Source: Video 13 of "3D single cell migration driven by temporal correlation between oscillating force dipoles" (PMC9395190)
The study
The authors film single fibroblasts, mainly NIH3T3 mouse fibroblasts, inside a soft, elastic, fibronectin-containing matrix laid down by other fibroblasts that were then removed (cell-derived matrix). They track how cells move and how the matrix around them is displaced, and use drugs and laser cuts to perturb the cells.

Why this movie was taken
It belongs to the laser ablation experiments, in which a small spot in the cortex of a cell is hit with a pulsed infrared laser (800 nm, point exposure of 100-200 ms). Left panel: transmitted-light view (grey) of the cell and surrounding matrix. Right panel: the same field in red, mCherry-LifeAct, which labels actin filaments. The white arrow in both panels presumably marks the targeted site; the caption does not say so. No other treatment is mentioned. The cell is probably NIH3T3, though the line is not named for this movie. The printed clock is mm:ss, from 00:00 to 05:18; whether 00:00 is before or after the cut is not stated. Scale bar 20 µm.

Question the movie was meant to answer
After a local laser cut, do actin, cell shape or the surrounding matrix change, and if so where and when?

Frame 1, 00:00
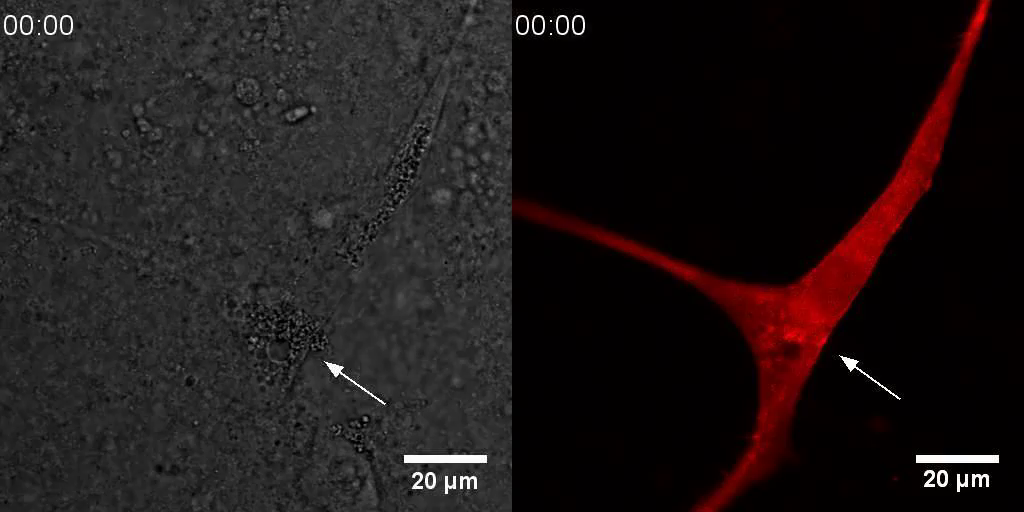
A fibroblast is stretched between three arms anchored in a soft, fibronectin-containing matrix, and this balance of pulling forces is what the laser cut will disturb. In such cells, integrin adhesions couple the matrix to actin, and myosin II contracts the actin cortex and bundles, so each arm pulls on the fibres and on the other arms. The cortex is a thin contractile actin layer under the membrane. Cutting it should release tension locally, and the cell may respond by recoiling, bulging or rebuilding actin there, while the elastic matrix may shift as the load changes.

Here the cell has one thick arm and two thinner ones, and its edges curve inward between them, as expected of a cortex under tension held by distant anchorages. LifeAct fills the body and arms fairly evenly, with no thick stress fibres resolved. It is brighter in a few patches near the arrowed flank, where its outline is smooth and unbroken. In transmitted light, however, a small knob of granules already projects a few micrometres past that outline, so part of the cell there is probably actin-poor or lies at another depth. A small LifeAct-poor hole beside the patches matches a round, clear body among the granules, so it is probably a vacuole that excludes actin, though laser damage cannot be ruled out. The bright patches could be resting cortical actin or an early response, since the moment of the cut is unknown.

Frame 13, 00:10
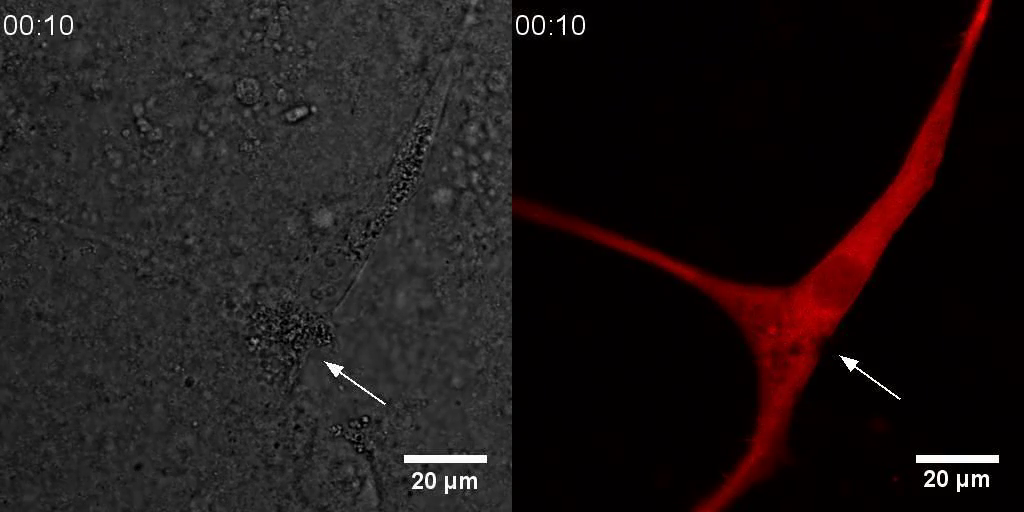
The laser cut most likely fell between 00:05 and 00:06, and the fibroblast is now losing its grip on the matrix along all three arms. Until 00:05 the bright LifeAct patches and the matrix both held still, so the patches were resting actin. The patches then disappear within about a second and a notch opens in the flank, 0.5 to 0.8 µm deep by 00:10, as if the severed cortex is being drawn apart. Rapid loss of cortical actin after calcium entry is an added possibility: it follows laser wounding in other mammalian cells (PMC5140269).

Over the same seconds, the matrix beside each arm slides away from the cell body, by about 0.5 µm along the upper and lower arms and 0.1 µm along the left arm. The fibres had therefore been held under tension and are now springing back, although the arms stay attached. One small cut has lowered the pull of the whole cell.

The granules bunch closer together and the clear body is lost from view, so cytoplasm has probably shifted. An oval LifeAct-poor region, probably the nucleus, stands out more as surface texture fades. Distant matrix keeps its sharpness, so the cell itself probably moved in depth as tension fell, which may account for part of the patch loss.

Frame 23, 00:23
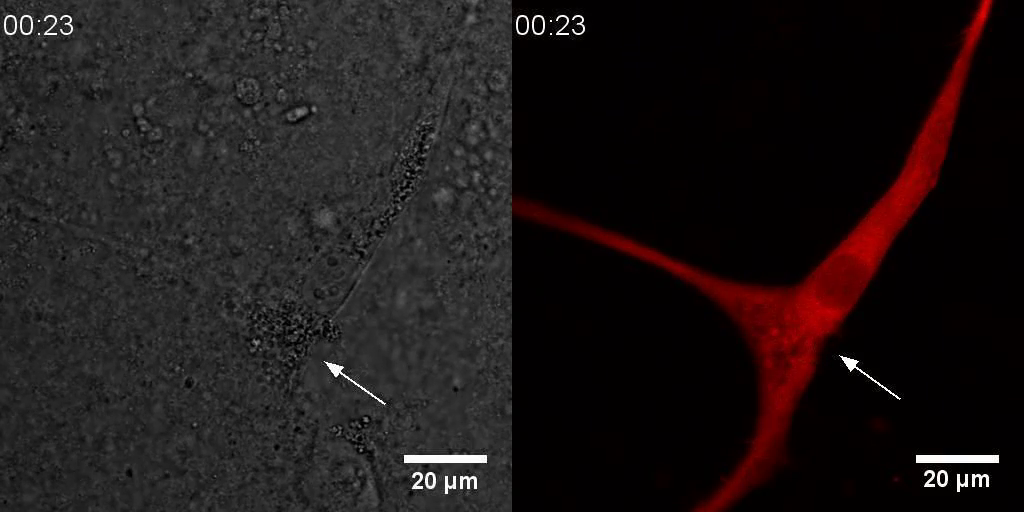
The fibroblast keeps relaxing, and the elastic matrix goes on recoiling away from it until about 00:23. Beside the lower arm the fibres have moved outward by roughly 0.5 to 1.3 µm, beside the upper arm by 0.3 to 0.9 µm and beside the left arm by about 0.2 µm, with the displacement fading with distance. The upper arm's actin outline, its granules and the nucleus shift outward too, so the arms are being pulled back along their anchorages. The motion is fastest at first and slows by 00:23, as expected when stretched fibres settle against a cell with less contractile tension. The loss is therefore not confined to the wound.

At the wound, the granule-filled knob that was already present is pushed about 2 µm farther out. LifeAct shows only a faint fringe there, so the knob is actin-poor in this plane. Internal pressure acting on the weakened cortex could extend it like a bleb, and the outward movement of the neighbouring upper arm may carry it as well.

The LifeAct band between nucleus and wound was already present at 00:10 and stands out only slightly more, so actin recruitment for repair is not yet established. The LifeAct-poor holes blur and shrink further, consistent with shifting vacuoles or depth.

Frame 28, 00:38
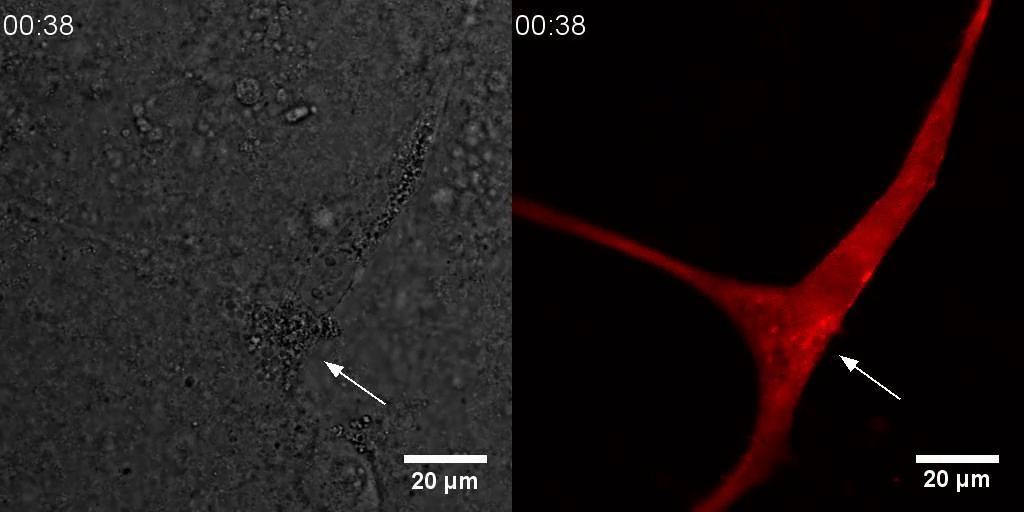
The fibroblast has begun to pull again, about 25 seconds after the probable cut, just as it starts building actin along the injured side. The outward slide of the matrix stops by 00:28 and reverses by 00:33. At 00:38 the fibres beside the upper and lower arms have regained roughly a third to a half or more of the distance they had lost.

A LifeAct spot appears at the cell edge beside the nucleus by 00:28, about 24 µm from the wound, and brightens and lengthens along the edge through 00:38. Patches next to the wound follow, faint at 00:33 and distinct by 00:38. Calcium entry and RhoA activation could drive such assembly, with myosin gathering existing filaments as an alternative; neither is visible here. In fibroblasts on flat gels, local RhoA activation raises both actin and the pull at distant adhesions (PMC5477492), so recovery of tension throughout the cell fits the same pathway.

The edge spot is the stronger evidence for new actin, because it arises while the nucleus is still sharply outlined. The wound patches return as the nucleus fades and fine texture reappears, so the cell has probably moved back in depth, and some of their earlier loss may have been focus rather than severed cortex. The granule-filled knob persists without clear growth.

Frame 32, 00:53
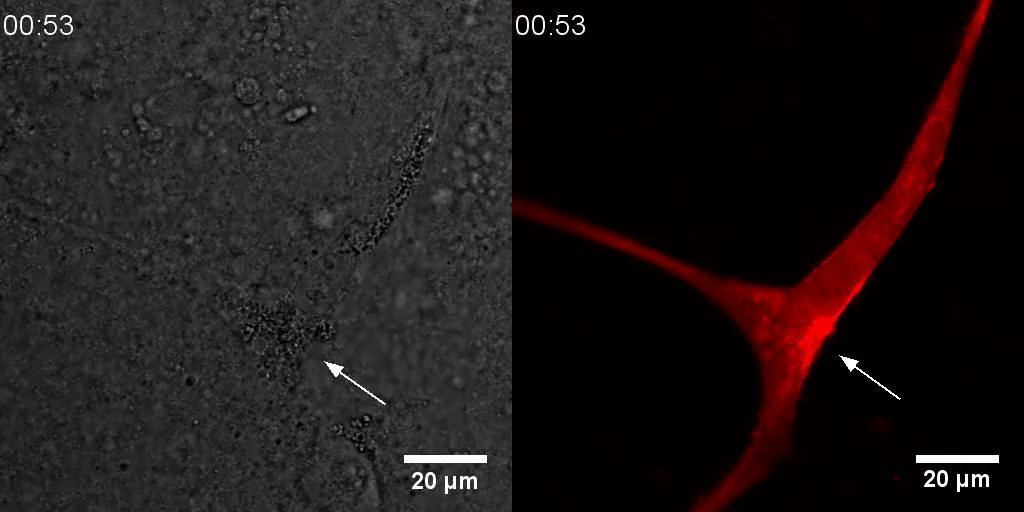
The fibroblast is now concentrating actin at the wound and has recovered most of the pull it lost. The separate LifeAct patches at the arrowed flank brighten by 00:43 and merge by 00:48 into a dense mass, which by 00:53 reaches the cell edge. LifeAct also extends along the edge in both directions, joining the earlier strip beside the nucleus and running toward the lower arm. The strip's brightest point has moved a few micrometres toward the wound. The nucleus and most of the upper arm do not brighten with it, so a depth shift alone cannot explain the gain.

The matrix beside the upper arm is back within about 0.2 µm of its place before the cut. Beside the lower arm it has passed that place and is being drawn toward the body, by 0.2 to 0.5 µm. Contraction is therefore rebuilding together with wound actin, and is strongest on the lower arm. Wound-triggered RhoA and formin activity probably drives assembly and myosin the pull, although LifeAct reports neither. In wounded HeLa cells actin also gathers within about 30 seconds, but myosin does not rise above its level before wounding (PMC6636100).

The actin outline at the lobe draws back in from its position at 00:38, consistent with a rebuilt cortex holding internal pressure. The left arm's matrix has not yet been pulled in.

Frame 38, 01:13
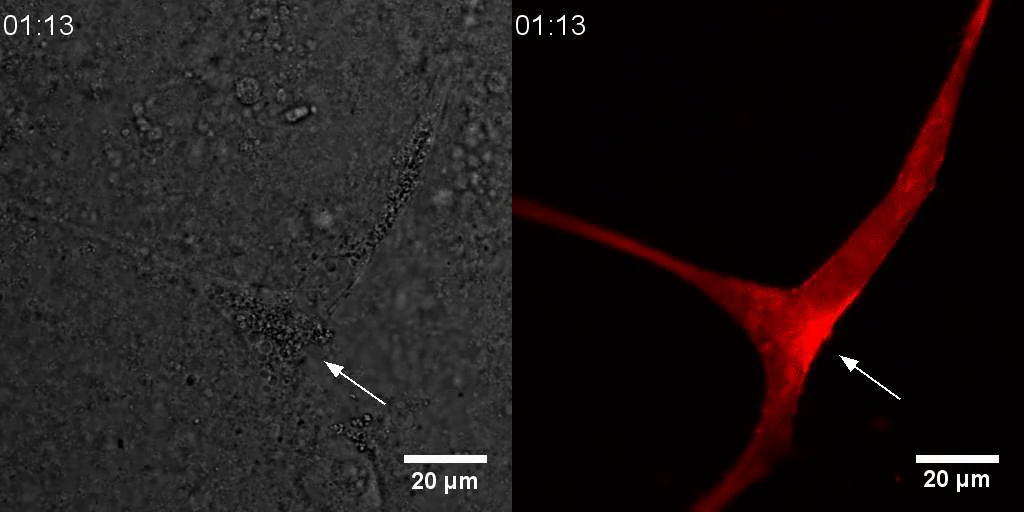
The fibroblast is contracting around its wound, drawing actin and matrix inward together. The LifeAct mass deepens into the cell body and fills most of the injured flank by 01:08, while the outline there straightens. In the strip beside the nucleus, the far end fades and the brightest point has moved from about 24 µm to 15 µm from the wound since 00:33, near 0.2 µm per second. This fits myosin drawing cortical filaments toward the injury, although distant filaments could be disassembling while new ones form nearer the wound. Diffuse LifeAct in the upper arm falls by about a sixth since 00:23, so the wound may be taking actin from elsewhere, though depth could contribute.

The matrix responds unevenly. Beside the lower arm it has been dragged toward the body, to 0.5 to 1.2 µm beyond its position before the cut, and the root of that arm has thinned by about 1.7 µm as its concave side draws in. Beside the upper arm the fibres are near their starting position, and beside the left arm they remain about 0.2 µm outward. The cell therefore pulls harder on one arm than it did before wounding.

The granule knob has drawn back nearly to where it began, although a few granules still lie at the margin.

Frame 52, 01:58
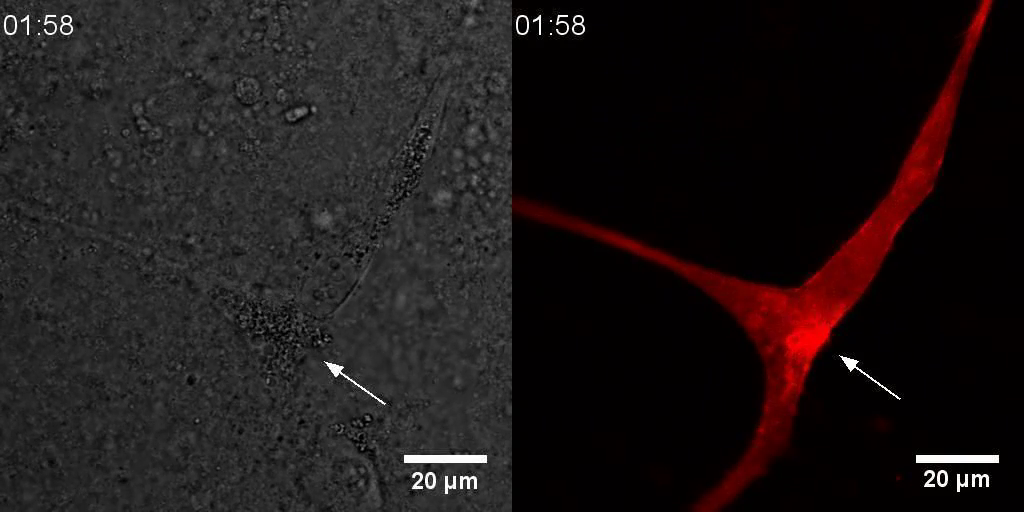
The fibroblast is compacting its wound actin while its strongest pull begins to pass from one arm to another. The LifeAct mass is largest at about 01:38, near 40 µm², and then shrinks. The strip beside the nucleus shortens and dims, and by 01:58 the signal below the wound has pulled back from the edge. What remains is a dense patch around a small LifeAct-poor hole, probably a vacuole caught in the meshwork.

From about 01:33 the upper arm narrows by roughly 1 µm just beyond the nucleus, while the edge beside the nucleus bows outward by about 0.5 µm. Granules farther up that arm move 2 to 3 µm toward its tip. Local contraction at this waist probably squeezes cytoplasm both ways, though pressure from the wound, or a flank that has lost its actin strip, could also help.

Inward pull on the lower arm's matrix peaks at about 01:33, at 0.6 to 1.3 µm, and starts to ease. Beside the upper arm the fibres are now mostly 0.1 to 0.7 µm inward of where they began. The left arm's matrix, still about 0.2 µm outward at 01:33, has swung inward past its starting point by 01:58. The arms are therefore contracting out of step.

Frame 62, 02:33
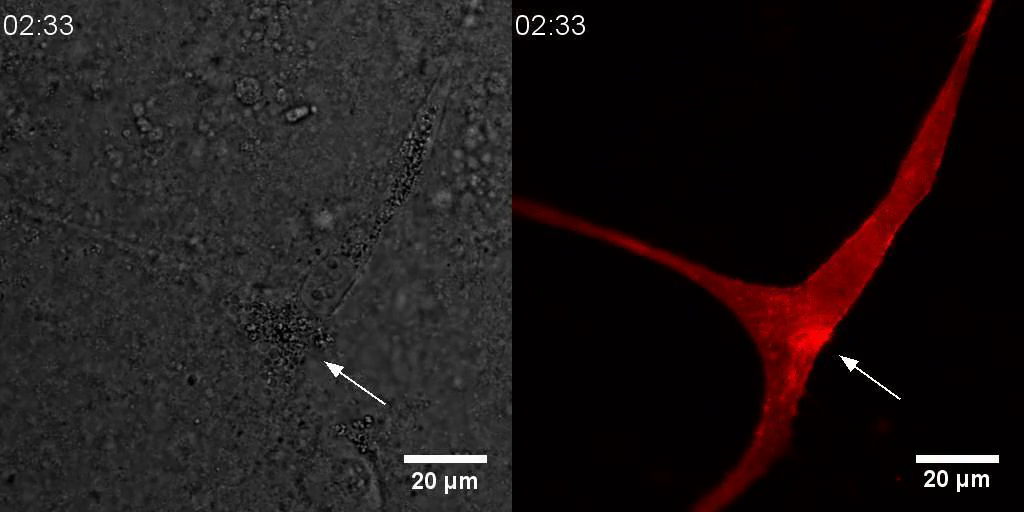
The fibroblast is now dismantling or dispersing its wound actin while it pulls on the left arm. The dense LifeAct patch stays compact until about 02:13, then dims and thins, mostly from its inner side, and its dense area is down by nearly half since 01:38. By 02:33 the brightest remnant lies against the injured edge, and the rim around the LifeAct-poor hole, probably a vacuole, is thinner. Falling RhoA activity and cofilin-driven disassembly could explain this, with remaining filaments kept at the membrane, but neither is visible here.

The left arm's matrix moves 0.5 to 0.7 µm toward the body in this interval, reaching 0.3 to 0.9 µm inward of its place before the cut. Beside the lower arm the fibres begin to slip back outward. Force therefore keeps shifting between arms even as actin at the wound falls, so contraction elsewhere in the cell must contribute.

In the upper arm, the waist beyond the nucleus reaches its narrowest, about 1.3 µm thinner than before, and LifeAct puncta line its edges, which supports contraction there. Granules beyond it are still displaced toward the tip. The bowed edge beside the nucleus eases back by roughly half a micrometre. Fine texture sharpens across the body, so a depth shift probably contributes to the puncta and to some of the patch's dimming.

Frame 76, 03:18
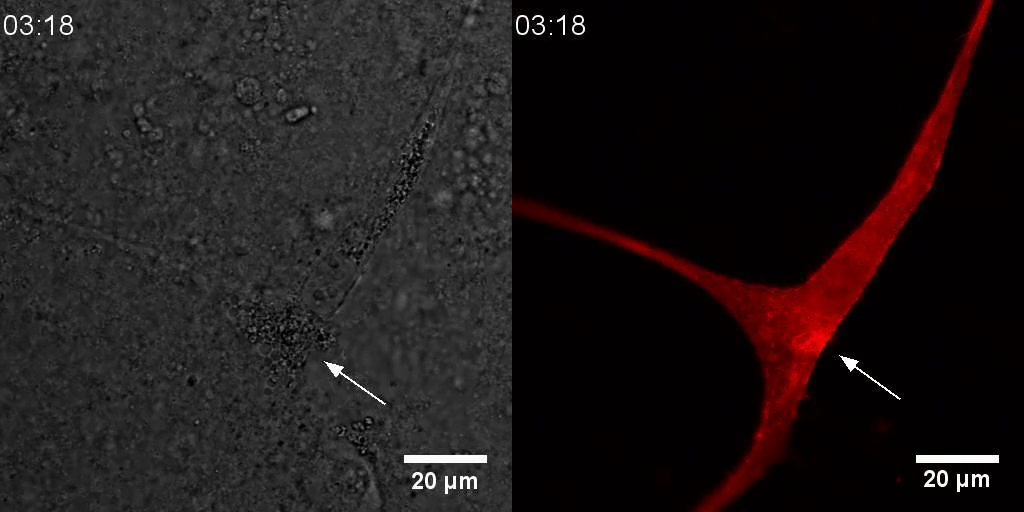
The fibroblast is letting the lower arm go while it holds the left arm in. The lower arm's matrix returns most of the way to its position before the cut, from roughly 0.5 to 1.0 µm inward at 02:33 to 0.15 to 0.5 µm. The left arm's matrix creeps in only a little farther and levels off at its maximum, about 0.4 to 1.0 µm inward. Pull is therefore no longer evenly shared, and anchored arms can relax independently.

The dense LifeAct patch shrinks until about 02:58, then holds with some flicker, as the streak into the lower arm also weakens. The upper arm brightens slightly, so bleaching is unlikely. Filament disassembly probably outpaces assembly and then balances it. The fading streak fits the lower arm's loss of pull. The LifeAct-poor hole regains a clear thin rim by 03:13 to 03:18, so the presumed vacuole is still there.

The shoulder at the wound flattens into the line of the upper arm, and no new bleb appears. The upper arm's waist widens again by about half a micrometre, and granules beyond it flow 2 to 3 µm back toward the cell body. This reverses their earlier outward displacement and is expected if a local constriction there is relaxing.

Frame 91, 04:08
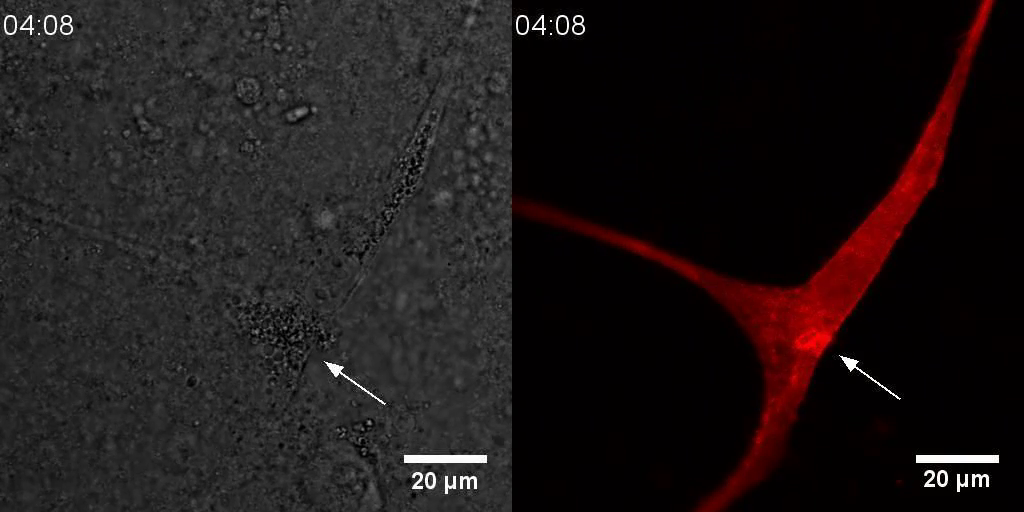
The fibroblast gathers actin at the wound a second time, more weakly than before, and this time the lower and upper arms continue to relax. The dense LifeAct area grows by roughly a fifth to a quarter from 03:18 to about 03:48, reaching only half its first maximum, and then starts to fall. By 04:08 what remains has compacted into a sharp rim around the LifeAct-poor hole, thickest on the side facing the injured edge. The transmitted-light focus jumps between 03:23 and 03:28, just as the gain becomes clear, so a change of plane could explain part of it.

Actin is probably assembling on a vacuole or on membrane taken in during repair. A contractile ring around the wound, as in Xenopus oocytes, is an alternative, but a similar hole was present before the cut, and wounded HeLa cells gather actin without such a ring (PMC6636100).

Beside the lower arm, the matrix is back at its position before the cut or slightly outward of it, and the upper arm's matrix also moves outward by about 0.2 to 0.3 µm. The left arm's matrix stays inward, by 0.3 to 0.9 µm. This second gathering therefore brings no visible renewed pull. The edge above the patch dips slightly, leaving a small shoulder, as the wound-side flank drifts outward.

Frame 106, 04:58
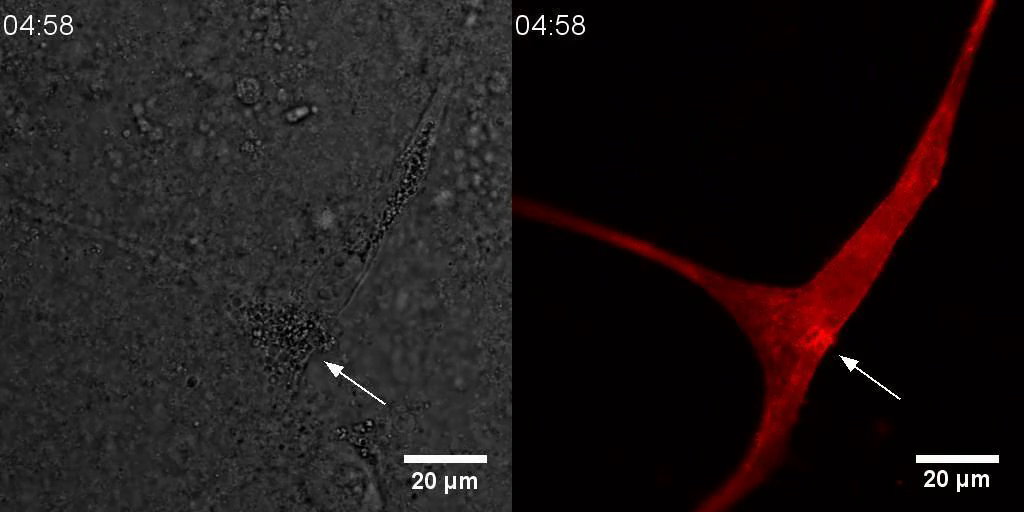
The fibroblast is breaking up its second build-up of wound actin, leaving less than half of the dense area seen at 04:08. The LifeAct rim around the hole stays dense until about 04:13, then thins and loses its continuity. By 04:58 it is a looser, mottled patch with several small dark gaps, still brightest against the injured edge. Disassembly is probably outpacing assembly again, perhaps as RhoA activity falls, while some cortical filaments remain at the membrane.

Part of this may be a depth shift of the cell, because the nucleus loses its smooth outline as fine texture sharpens across the body and upper arm. The focus jump near the start of the second build-up adds doubt, so pulsing is less certain than the persistence of actin at the wound.

The lower arm's matrix drifts 0.2 to 0.3 µm farther outward, past its position before the cut, and the upper arm's also moves outward by about 0.2 µm. The left arm's stays inward. The cell therefore carries a different share of load on each arm than before wounding. The injured flank bows slightly farther outward, but the shoulder does not grow into a bleb, consistent with a cortex that now holds against internal pressure.

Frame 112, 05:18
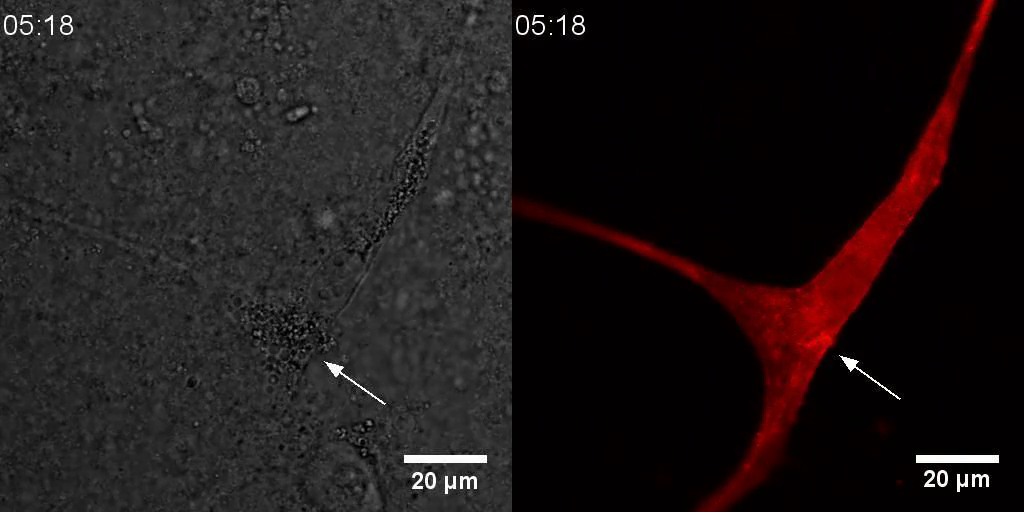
The fibroblast is left with a small remnant of actin at the injured cortex and a changed balance of pull between its arms. The mottled LifeAct patch holds until about 05:03, then loses its inner and lower parts. By 05:18 it is a short band against the edge with a faint streak running inward. Net filament disassembly is probable, with the last filaments held at the membrane. The LifeAct-poor hole is no longer distinct, so the presumed vacuole has either lost its actin rim or left the focal plane. The arms dim little, so general bleaching is unlikely.

The shoulder persists without becoming a bleb, suggesting that the cortex contains internal pressure although the original outline is not fully restored. The matrix beside the left arm remains 0.3 to 0.9 µm closer to the body than before the cut, while beside the lower arm it lies 0.1 to 0.6 µm farther out. Both edges of the lower arm's root and of the nuclear region now sit about 1.5 µm toward the injured side, so the cell body has shifted slightly that way, although no arm has let go.

Over five minutes, the actin response stayed near the wound but its mechanical effect did not: the whole cell relaxed, re-contracted and settled with a new load on each arm.

